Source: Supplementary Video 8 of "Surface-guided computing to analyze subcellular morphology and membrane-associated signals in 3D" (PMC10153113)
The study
The authors present u-Unwrap3D, software that maps a 3D cell surface and its signals to simpler representations, including a flat 2D image, and back, so that surface features can be tracked.

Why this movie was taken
It applies the method to membrane ruffles, thin actin-rich protrusions. One SU.86.86 pancreatic ductal adenocarcinoma cell on fibronectin-coated glass expresses Tractin-mEmerald (actin marker) and myristoylated CyOFP1 (diffuse membrane marker). Light-sheet volumes were taken every 2.27 s for 30 time points; the video shows them in successive views. View 1, left to right: raw Tractin-mEmerald volume (grey, two viewing angles), 3D surface, topographic surface, flat (u,v) map; surfaces are coloured by mean curvature H (top, -1 to 1 per µm) or Tractin (bottom, blue low, red high). View 2: optical-flow tracks in 2D, polar and 3D form. View 3: all tracks, then lamella and lamellipodia tracks coloured by speed (0 to 10 µm/min) and by Tractin/CyOFP1-curvature correlation (-1 blue, +1 red). Scale bar 20 µm.

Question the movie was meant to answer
How do ruffles and surface actin move over the cell, how fast, and how does actin signal relate to surface curvature?

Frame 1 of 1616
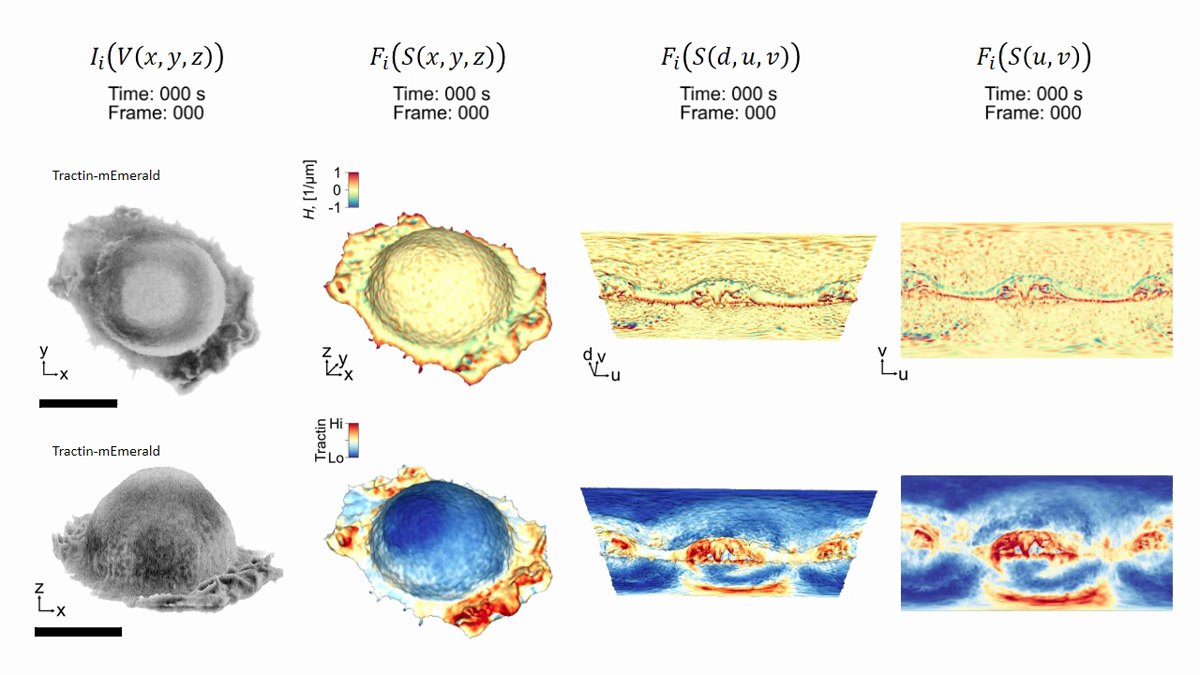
This pancreatic cancer cell is spread on fibronectin as a tall, rounded body ringed by a thin lamella, with actin-rich ruffles folding up from its skirt. In adherent cells generally, integrins grip the fibronectin while Rac and WAVE drive Arp2/3 to build branched actin against the edge membrane. Actin assembly pushes the edge outward, myosin and membrane tension carry the network back, and a lamellipodium that fails to stick tends to lift into a ruffle. The experiment asks how these folds and the surface actin travel, how fast, and whether Tractin, which binds F-actin, rises where the membrane bends.

At time zero the cell is already ruffling. Tractin is concentrated in two patches at roughly opposite ends of the skirt, the larger one crumpled into tall, intersecting ridges that stand clear of the glass in side view. The dome is smooth and Tractin-poor, probably because only a thin cortex covers the bulky interior. Curvature is strongly convex along ridges and the cell margin, and concave at the foot of the dome. Short spikes on the quieter flanks may be filopodia or retraction fibres. Actin assembly therefore looks spatially focused, but a single time point cannot show direction or speed of movement, or whether the cell is migrating.

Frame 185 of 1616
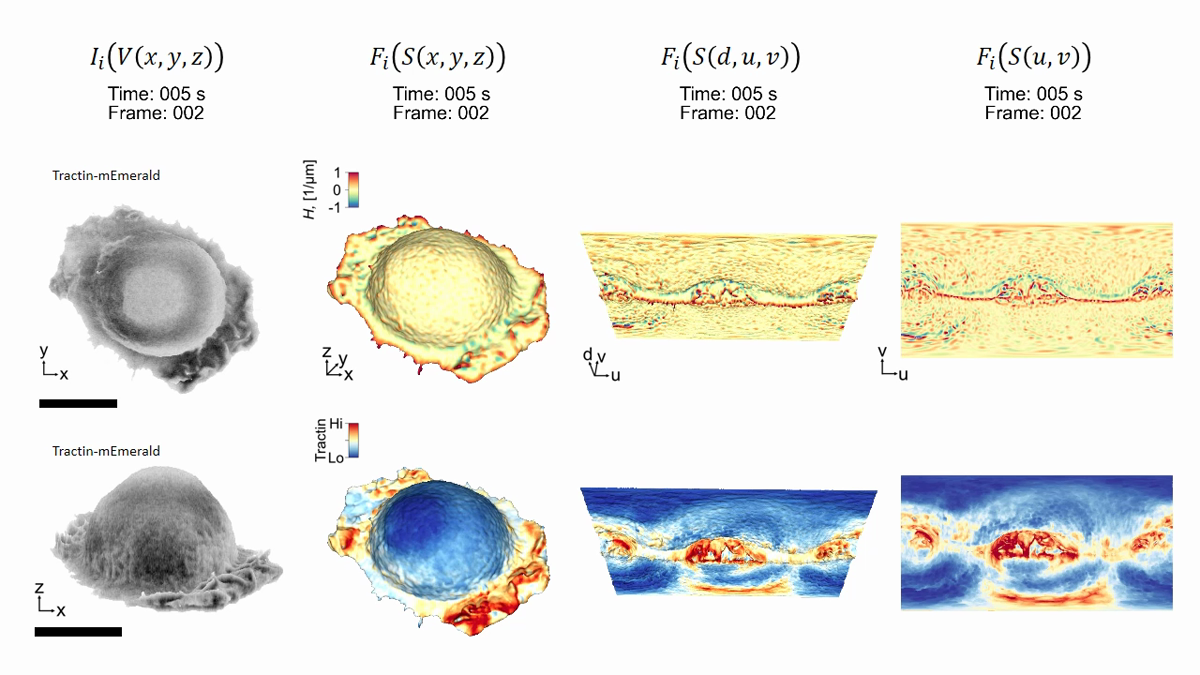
The cell keeps rebuilding its ruffles within seconds while its body stays put. The clock now reads 5 s because the sequence has played through and restarted, so the return to a near-initial shape is not a recovery. Even in these 5 s, the ridges in the larger ruffle shift and the tip of the smaller patch becomes blunter.

Over the first pass, the smaller patch loses its Tractin hot spot by about 20 s, and its margin draws in by about 3 µm over 66 s, becoming rounder and spikier. In the larger patch the tall crossing folds give way to longer, lower ridges behind a thin advancing sheet, and strong Tractin contracts toward one corner. That corner persists to the end, when it stands out as a short finger. The dome outline moves by no more than about 1 µm, so actin turnover and network movement appear concentrated in the skirt.

Probably Arp2/3-driven assembly continues at that corner, while elsewhere folds collapse as filaments disassemble or are pulled inward. Tractin intensity alone cannot separate disassembly from actin moving away, which the tracks should help with.

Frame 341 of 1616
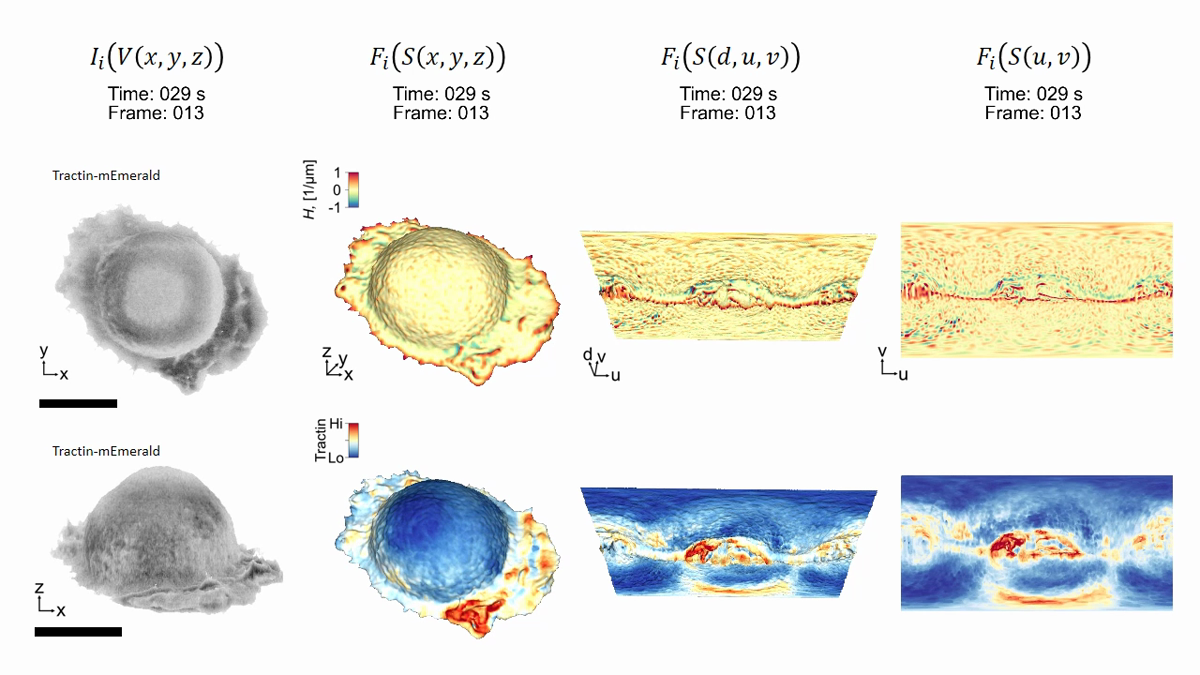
The larger ruffle is remodelling from crumpled folds into a flatter lamella with one strong actin focus. The sequence has looped again, so the comparison runs from 5 to 29 s of the same recording. By 16 s the Tractin-rich ridges form a band beside the dome. By 29 s a pale, thin sheet lies outside them, and in side view the folds are mostly long and low, with the far tip still raised. The outer edge really does spread: it gains about 3 µm between 11 and 29 s, roughly 10 µm/min, a speed that actin assembly at a lamellipodial edge could supply. Whether the older folds also travel inward cannot be read from the shapes alone. At the other end of the cell the smaller patch's margin is already drawing in, by 1 to 2 µm.

Curved ridges still cross the whole patch, yet the strongest Tractin occupies one corner, so bending alone does not predict high F-actin. Branched assembly probably persists there while older folds lose filaments. A Tractin band on the underside lies near the ventral centre, on the larger ruffle's side but set apart from the rim by a Tractin-poor zone. It holds its position, suggesting a more stable network under the cell body. Signal over most of the skirt and this band dims toward 27 s, so the weaker Tractin elsewhere may not all be actin loss.

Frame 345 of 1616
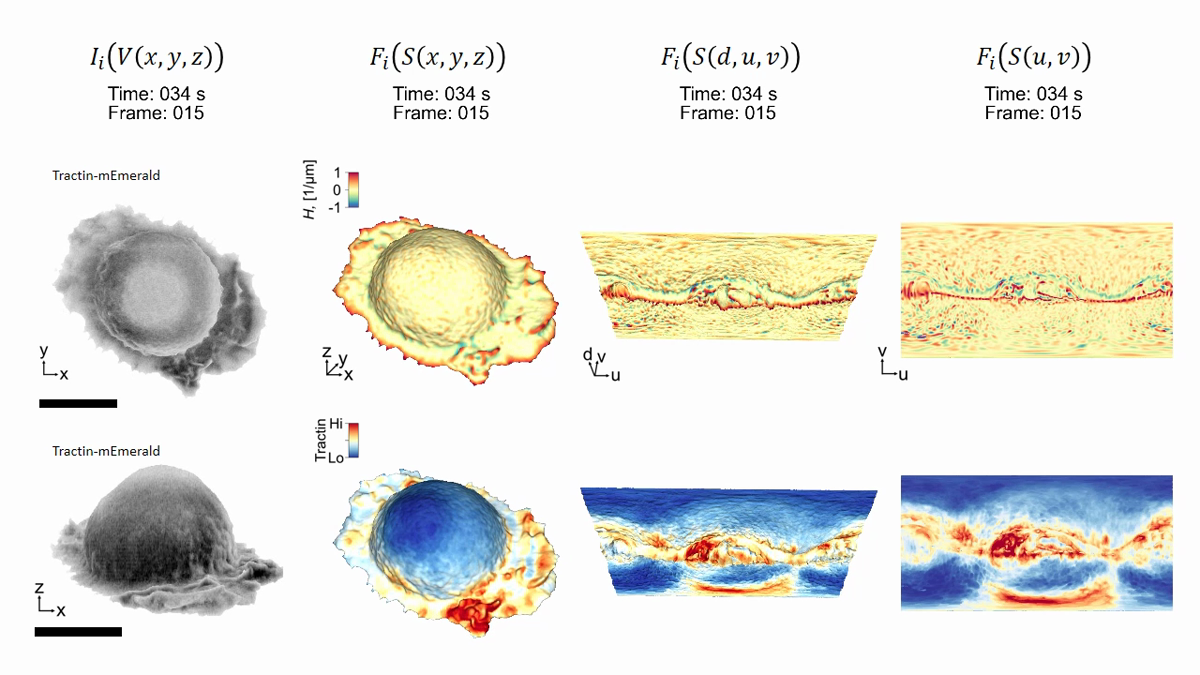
The cell keeps its actin-building focus in the same corner of the larger ruffle, while the sheet there folds again over 5 s. At 29 s the Tractin-rich corner is a compact wedge; by 34 s it is broken into curled ridges, with concave creases where it meets the dome. The indentation between the corner and the neighbouring sheet also deepens, from about 3 to 4 µm, so the corner is starting to stand apart. Probably continued filament assembly, or inward pull against a poorly attached edge, buckles the sheet faster than the focus itself can move or disassemble.

On the opposite side, a rounded knob at the margin broadens into a blunt point, so the quieter lamella is also being reshaped.

Tractin rises across most of the skirt at 34 s, almost entirely in the last 2 s, after dimming over the previous ten seconds or so. The band under the cell body brightens in the same step, without moving, and the detected cell outline grows slightly. A change in everything at once, faster than the preceding trend, is more likely an intensity fluctuation than a burst of assembly, so it should not be read as new actin in the corner.

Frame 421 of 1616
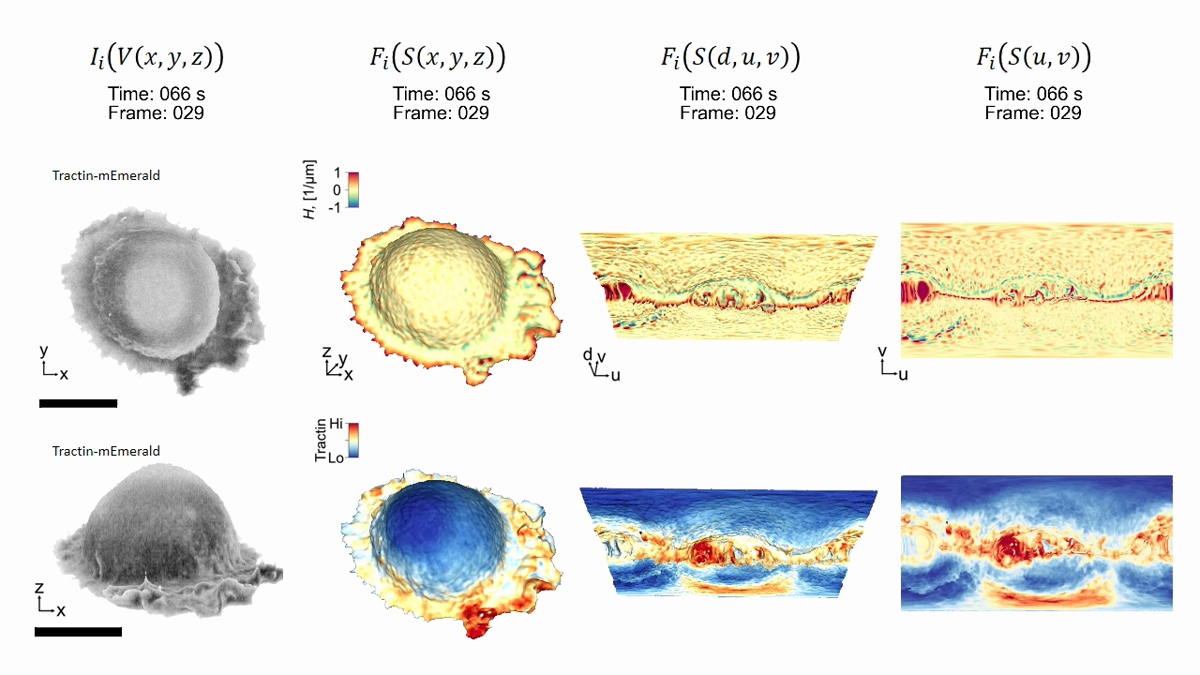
The cell goes on pulling in one side of its skirt while the larger ruffle on the other side breaks up into lobes. From 34 to 66 s, the blunt point on the quieter lamella recedes gradually by about 2 µm, continuing a withdrawal already under way, and leaves a rounder rim of short spikes close to the dome. The spikes are therefore more likely to be retraction fibres, left where adhesions still hold, than growing filopodia. Creases on the underside of that side were present from the start, faded while the signal was dim and returned when it brightened, so they do not mark this withdrawal. The widening of this convex rim on the flat map may partly reflect the shorter edge being stretched over it.

In the larger ruffle, the notch beside the Tractin-rich corner is already about 4 µm deep at 34 s. The lobe next to it pushes out another 2 µm until about 50 s, then falls back by as much, and a fresh thin lobe advances about 2.5 µm on the shoulder in the last 14 s. The corner's tip stays within about 1 µm while the margins beside it recede, so it narrows into a finger by 66 s. Neighbouring membrane retracting around a persistent actin focus would produce this shape. The dome stays still, so protrusion and retraction are still controlled locally within the skirt.

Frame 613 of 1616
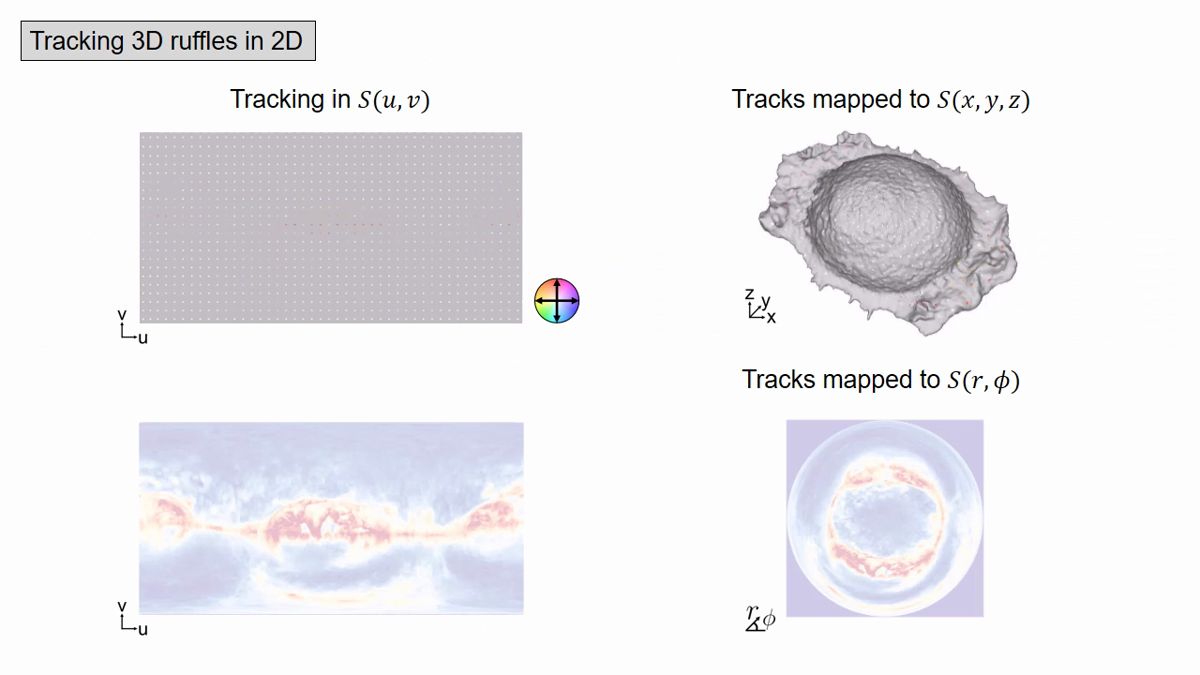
The cell's surface motion appears confined to its two ruffling patches, with the first tracked displacements pointing from the margin toward the dome. The recording has restarted near time zero in the tracking view, so the return of the broad, folded ruffle and the strong opposite patch is not regrowth of the finger or the retracted lamella. The view is still fading in, so its pale Tractin does not mean actin loss.

Of the points seeded over the whole surface, those that already show a direction lie mostly in the larger ruffle, with a few in the smaller patch; the dome and underside points look nearly still. The hue in the larger ruffle suggests inward movement, which fits ruffles travelling back as actin assembles at the edge and myosin or membrane tension carries the network inward, as in other lamellipodia. This supports the earlier suggestion that folds are carried inward, but the displacements are too short to give a speed or to exclude local folding. Optical flow also follows moving patterns, not individual filaments.

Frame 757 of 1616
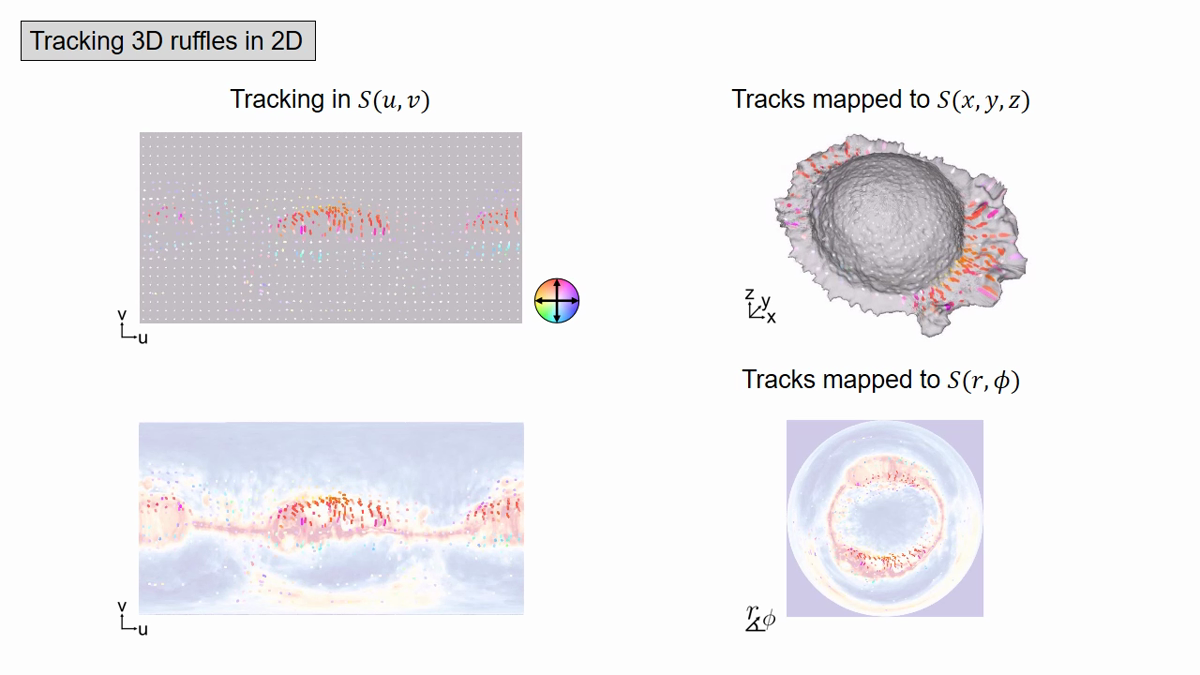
The cell carries its ruffles inward from the margin and stops them at the foot of the dome. By mid-sequence, tracks in the larger ruffle form a nearly parallel radial array from the rim to the dome. The smaller patch shows sparser, shorter inward tracks, while the dome and the flanks between patches barely move. This strengthens the earlier inference that folds travel inward, and fits retrograde flow, probably driven by assembly at the edge plus tension or myosin pull behind it.

On the underside, a few faint, short tracks point the opposite way on the flat map, which is also away from the margin. The lower surface therefore seems to move less, perhaps because adhesions hold its actin.

Late on, as the sheet breaks into the lobes and finger seen before, tracks shorten and lie nearer the dome. Flow may be slowing, but the seeded points have also moved inward, leaving the rim poorly sampled.

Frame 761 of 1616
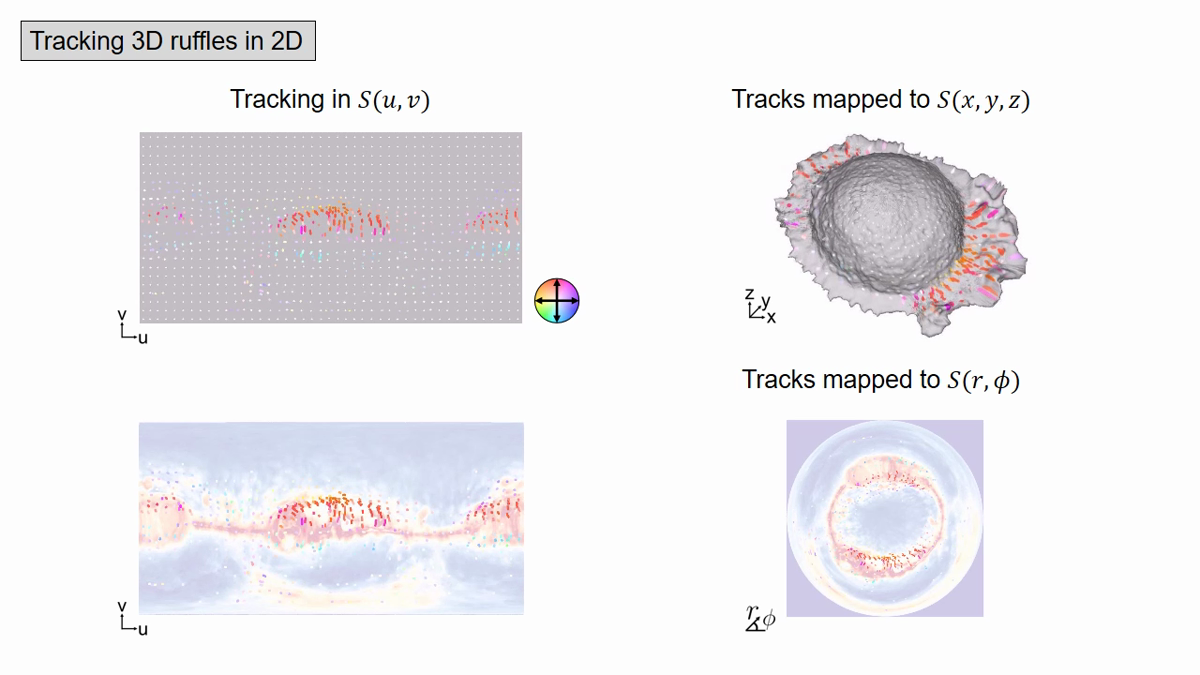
The cell shows no visible change in this interval. The lobes, the finger and every track sit where they were, so this is probably the same recorded time point still on display, and the stillness does not mean that ruffle flow has stopped.

The held pattern does show how local the flow is. In the larger ruffle, inward tracks crowd the lobed sheet up to the foot of the dome, while the finger itself carries almost none. A few tracks at the finger's base have a sideways component, which may mean the sheet is shearing or folding around it. The bare finger could be a slowly moving actin structure, in keeping with the persistent Tractin focus there, but the inward drift of seeded points would leave it just as empty, so its own flow remains unknown.

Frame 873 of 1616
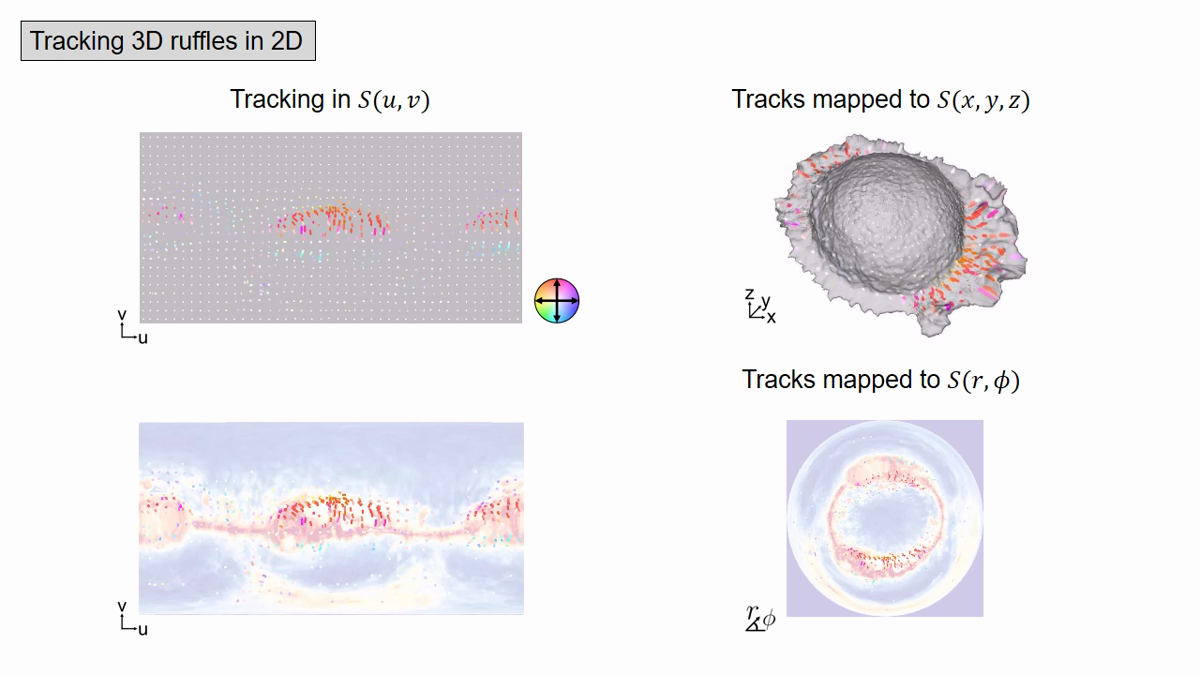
The cell repeats the same minute of ruffling as the tracking sequence replays, so the return to lobes and a finger is not a second cycle. Seen again in order, the replay clarifies how the finger forms. Early on, while the larger ruffle is still a broad folded sheet, inward tracks cover its actin-rich corner. They still reach toward the tip as the corner narrows, then bunch at its base once the finger stands alone. The bare finger therefore more likely reflects points carried out of it than the slow structure suggested earlier.

In the smaller patch, tracks run inward while its blunt margin still projects, and shorten as that margin recedes toward the dome. Retrograde flow there probably outpaces edge assembly, so the lamella withdraws; in the larger ruffle, assembly may replace more of what flows in. The retracting membrane could itself produce part of this apparent flow, and the tracks alone cannot separate the two.

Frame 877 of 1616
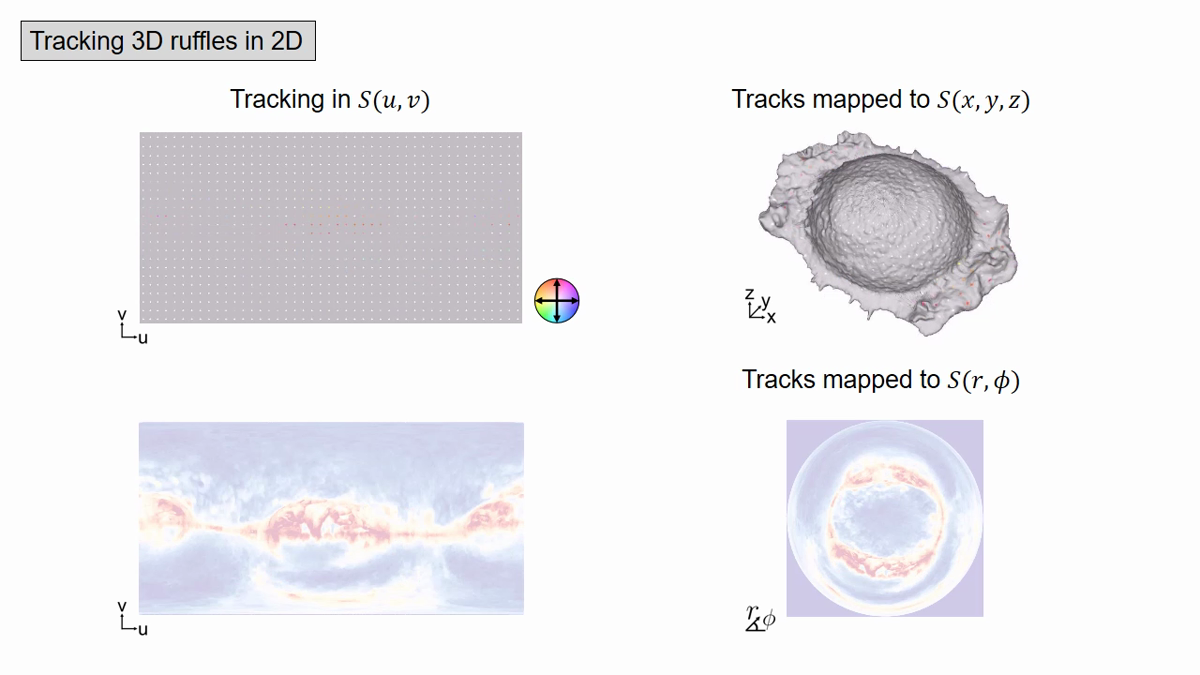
The cell has not refolded its skirt. The recording has jumped from its last moments to near time zero, so the return of the crumpled ruffle and projecting opposite patch is a restart. The jump does put end and start side by side, showing the net result of about a minute of flow.

The dome keeps nearly the same outline, while the smaller patch ends several percent of a cell width closer to it. The larger ruffle loses its tall folds and becomes lobed, yet its outer margin holds or advances slightly despite dense inward tracks. This supports the earlier idea that edge assembly there replaces what flows inward, probably by Arp2/3 branching, while the opposite edge falls behind. Folds could also travel inward as waves without net actin transport.

Tractin begins as a patchy network in the larger ruffle and ends more even, consistent with fold loss. The first short displacements again appear mainly there, so inward motion is already under way when recording begins.

